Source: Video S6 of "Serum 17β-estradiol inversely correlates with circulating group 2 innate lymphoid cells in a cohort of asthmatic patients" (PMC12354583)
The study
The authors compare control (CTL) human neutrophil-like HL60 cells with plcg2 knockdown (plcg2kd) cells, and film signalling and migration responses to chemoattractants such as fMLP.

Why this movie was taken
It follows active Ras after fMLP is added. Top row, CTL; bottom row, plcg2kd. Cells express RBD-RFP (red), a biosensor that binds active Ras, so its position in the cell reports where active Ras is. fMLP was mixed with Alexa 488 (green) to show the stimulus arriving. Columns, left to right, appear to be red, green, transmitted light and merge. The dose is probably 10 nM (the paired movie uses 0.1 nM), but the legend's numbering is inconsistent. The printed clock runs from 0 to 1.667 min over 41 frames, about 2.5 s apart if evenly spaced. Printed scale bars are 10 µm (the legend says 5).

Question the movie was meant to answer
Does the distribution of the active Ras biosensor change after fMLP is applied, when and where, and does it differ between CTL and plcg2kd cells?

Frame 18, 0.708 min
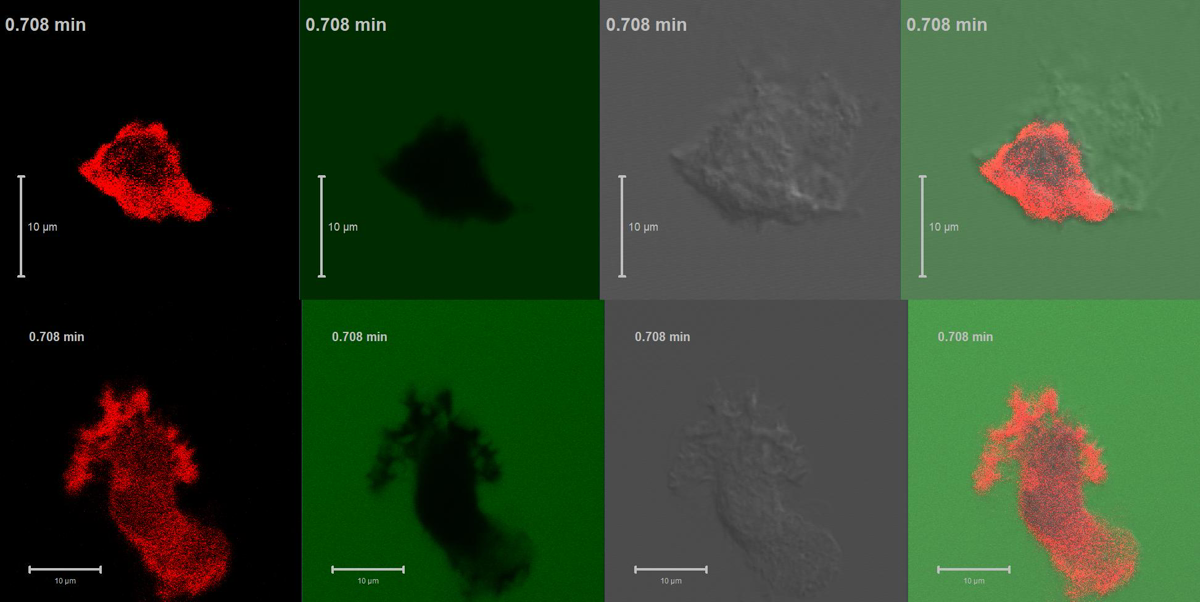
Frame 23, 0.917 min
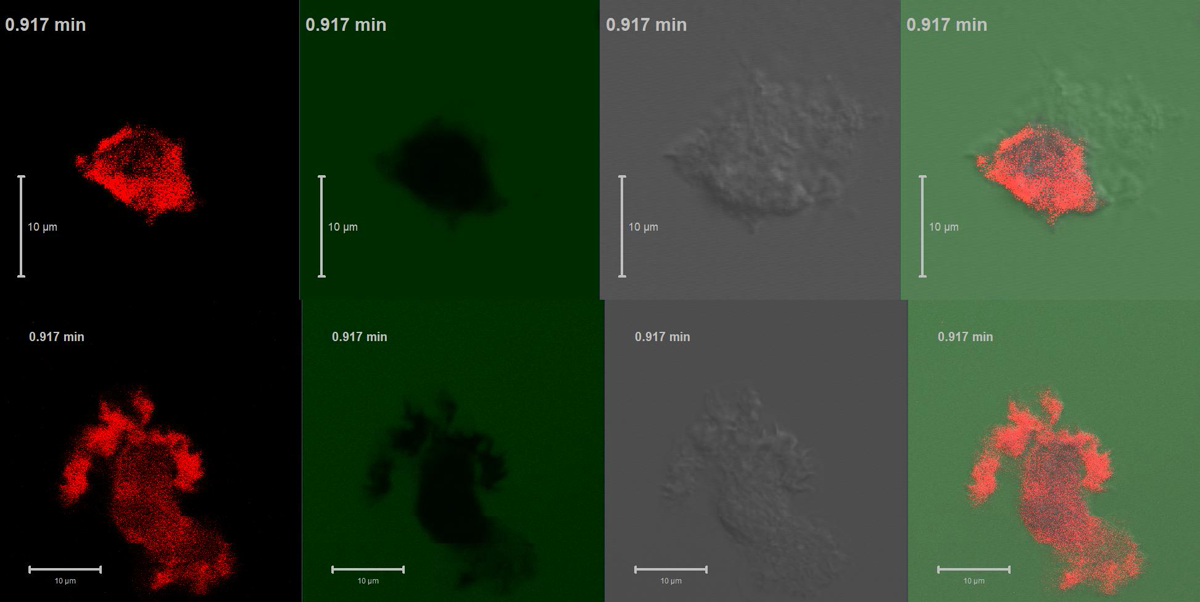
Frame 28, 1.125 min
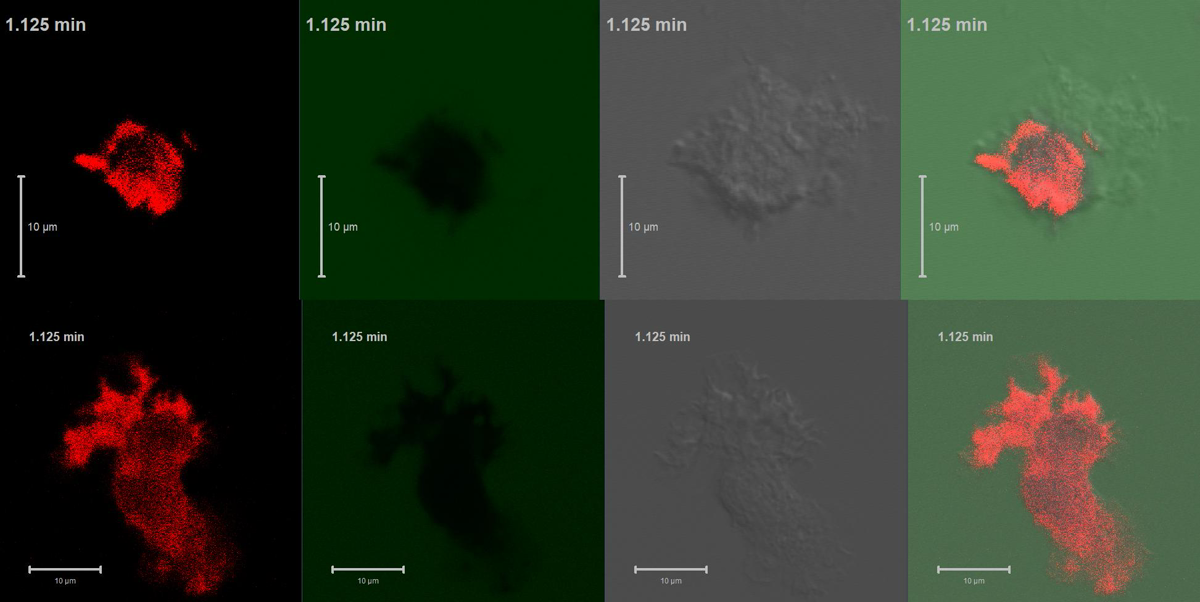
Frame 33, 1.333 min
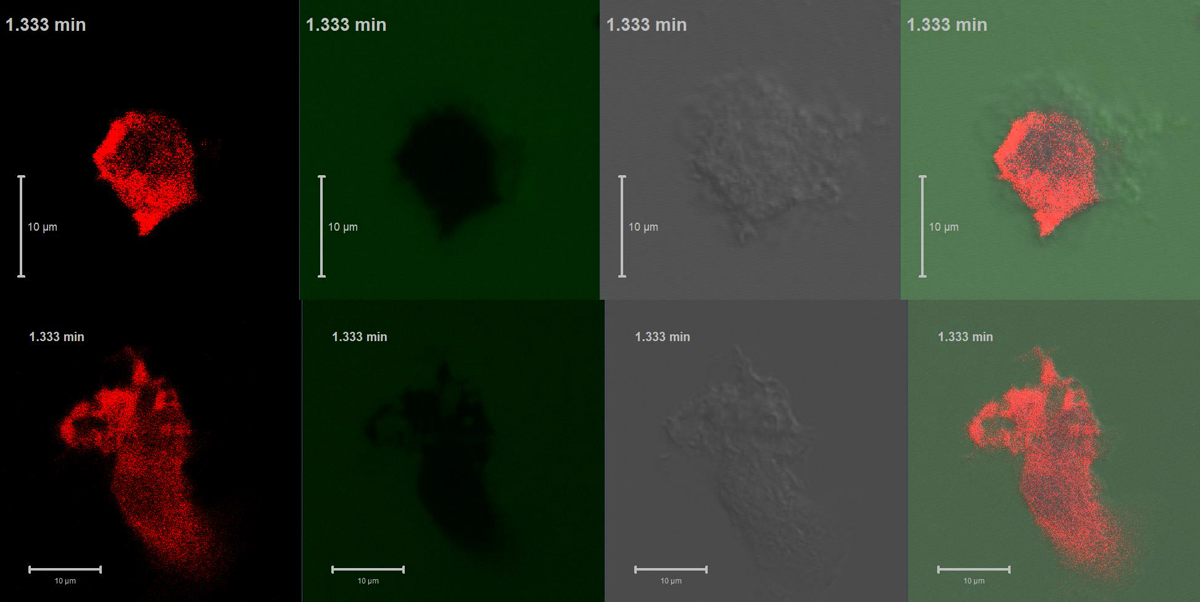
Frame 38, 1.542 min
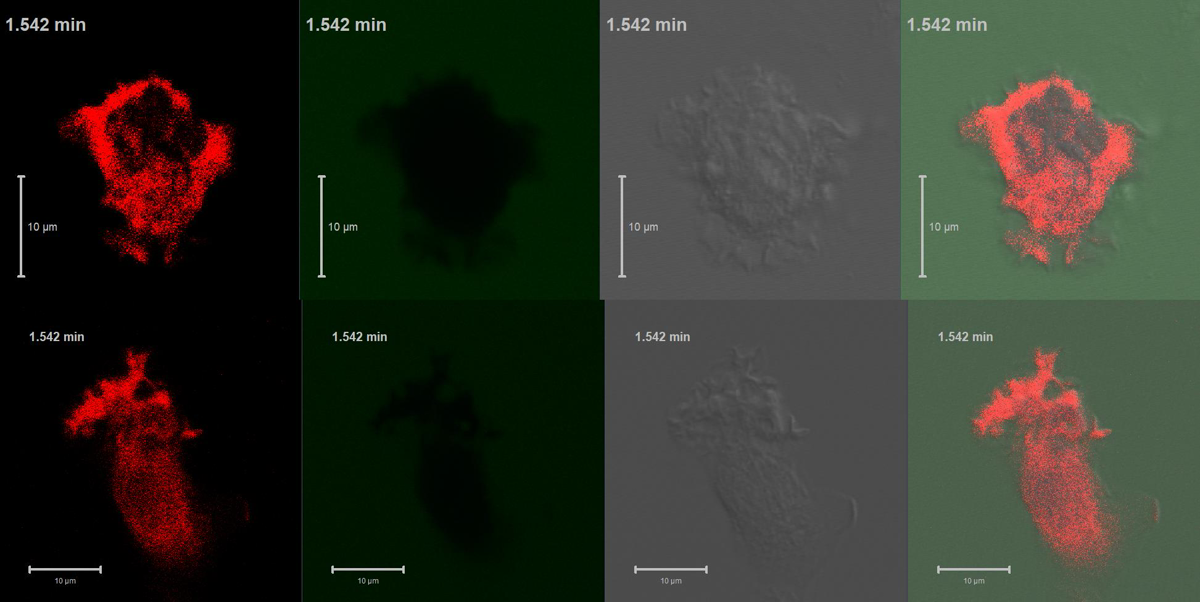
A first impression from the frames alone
Ras-rich protrusions persist in the plcg2kd cell while the CTL edge response subsides. Frames: the CTL rim thins and breaks up from about 0.75 to 0.917 min, while the plcg2kd cell keeps RBD-RFP in its broad-end folds to the end. Knowledge: HL60 cells give a transient Ras response that becomes non-adapting when the calcium-promoted GAP CAPRI is lost (PMC9630474). Inference: PLCγ2 may supply part of the calcium or DAG input that ends the first Ras phase without being needed to start it. Limits: one cell each, focus shifts in CTL, and folds that hold extra membrane and cytoplasm.

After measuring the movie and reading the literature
Ras-rich protrusions persist; the paper reports it
In one PLCγ2-depleted cell the active-Ras probe stays concentrated in front protrusions to the end of the film while one control cell's edge signal weakens and only partly returns, a difference the authors have already reported and explained.

The first reader saw active-Ras probe persist in protrusions of a plcg2kd cell while a control edge faded, and proposed that PLCγ2 helps end the first Ras phase. There is one cell of each kind. The test that would settle whether protrusions hold more active Ras per membrane cannot be run, because this movie has no membrane marker. Cause is untested here.

The dye added with fMLP is excluded from cells, so its shadow shows how much cell each pixel contains. Per excluded volume, plcg2kd protrusions hold about 2.1-2.6 times the probe of the core from frame 17 to 41. That measure reads high at any thin edge, already 1.9 at frame 3, so I compared protrusion and body edge with equal dye shadow. Protrusions were not richer in frames 7-15 (0.7-0.9), then 1.2-1.9 times richer in frames 17-41. Persistence in this cell is therefore real and not just thickness, though extra membrane remains possible.

Two measurements go against a simple failure to adapt. The plcg2kd body-side rim falls from 2.38 to about 1.2-1.4, and its depleted core refills. In the control, the edge average falls from 3.0 at frame 11 to 1.5-1.7 at frames 23-30, reaches 1.08 at frame 32, and then recovers only to 1.4-1.6. So the average does subside. Bright lateral lobes nevertheless reappear by eye after frame 33; my number for them used pixels picked for brightness, so it is not a test. Section area changes sharply at the same time, which suggests focus or spreading.

The comparison is also unmatched: dye falls by 84% near the plcg2kd cell and 35% near the control, the control begins partly saturated, and the plcg2kd cell starts with a probe-rich broad end. One further plcg2kd cell, at 0.1 nM, ends with Ras-rich lobes, 1.8-3.2 times core in its last three frames, with unreliable earlier values.

The linked article is unrelated. The true source, PMC12354650, already reports stronger and more sustained RBD-RFP translocation in plcg2kd cells from this movie, with pull-downs and four cells per genotype, and attributes it to poor CAPRI recruitment after a reduced calcium response. I viewed Figures S1 and S2 but could not open Figure 3. PMC9630474 describes transient Ras then actin-based reactivation in HL60 cells, and says capri-kd cells adapt at 10 nM, which leaves the CAPRI route uncertain at this dose. What remains new is only a one-cell refinement: the protrusion phase, rather than the whole-edge phase, may be what lasts.

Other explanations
1. Extra cytoplasm in folds. Against: at equal dye exclusion folds are 1.2-1.9 times brighter from f17. For: in f7-15 they are not brighter (0.7-0.9). About 10% as the whole cause after f17. 
2. Extra membrane per volume in folds, with no more active Ras per membrane. Not excluded: no membrane marker here; marker ratios in sister movies disagree (0.4-0.5 Video8, 0.8-1.8 Video10, 0.65-3.8 Video9; crude masks, some saturation). About 40% as a substantial contributor. 
3. CTL change is focus. About 25% for f11-23 (area nearly steady until f22, decline continuous); about 60% for the f28-32 break-up and part of the later return. 
4. Unequal stimulus history. Dye falls 84% against 35%; a falling stimulus would not simply predict persistence, but comparison is unmatched. About 15%. 
5. Cell variation or prior polarity: plcg2kd broad end is probe-rich at f1; 1 cell each. About 30%.

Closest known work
PMC12354650 (opened): this same movie, same result, same proposed mechanism, with population data. Left over here: dye-exclusion correction, the timing of protrusion enrichment in one cell, and the unmatched dye. 
PMC9630474 (opened): HL60 cells show transient Ras activation then F-actin-based reactivation under uniform stimulation, which matches two phases; capri-kd cells are non-adaptive at saturating fMLP but transient at 0.1 or 10 nM, which weakens the first reader's analogy at the likely dose here. 
J Leukoc Biol 2023 114:126-41 (not opened, not found): cited by the source as the earlier report.

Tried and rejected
Red-threshold rim/core: blurred edge dilutes rim. Opening-based CTL masks: unstable. Late CTL lobe ratio: pixels chosen by brightness, circular, so downgraded; the unselected periphery average is only 1.4-1.6. Per-volume fold/core: biased high at edges (1.9 at f3), replaced by the equal-exclusion test. Video7 CTL and early plcg2kd fold masks: unreliable. Marker ratios in Videos 8-10: inconsistent, leave the membrane rival open. Duplicate frames: none.

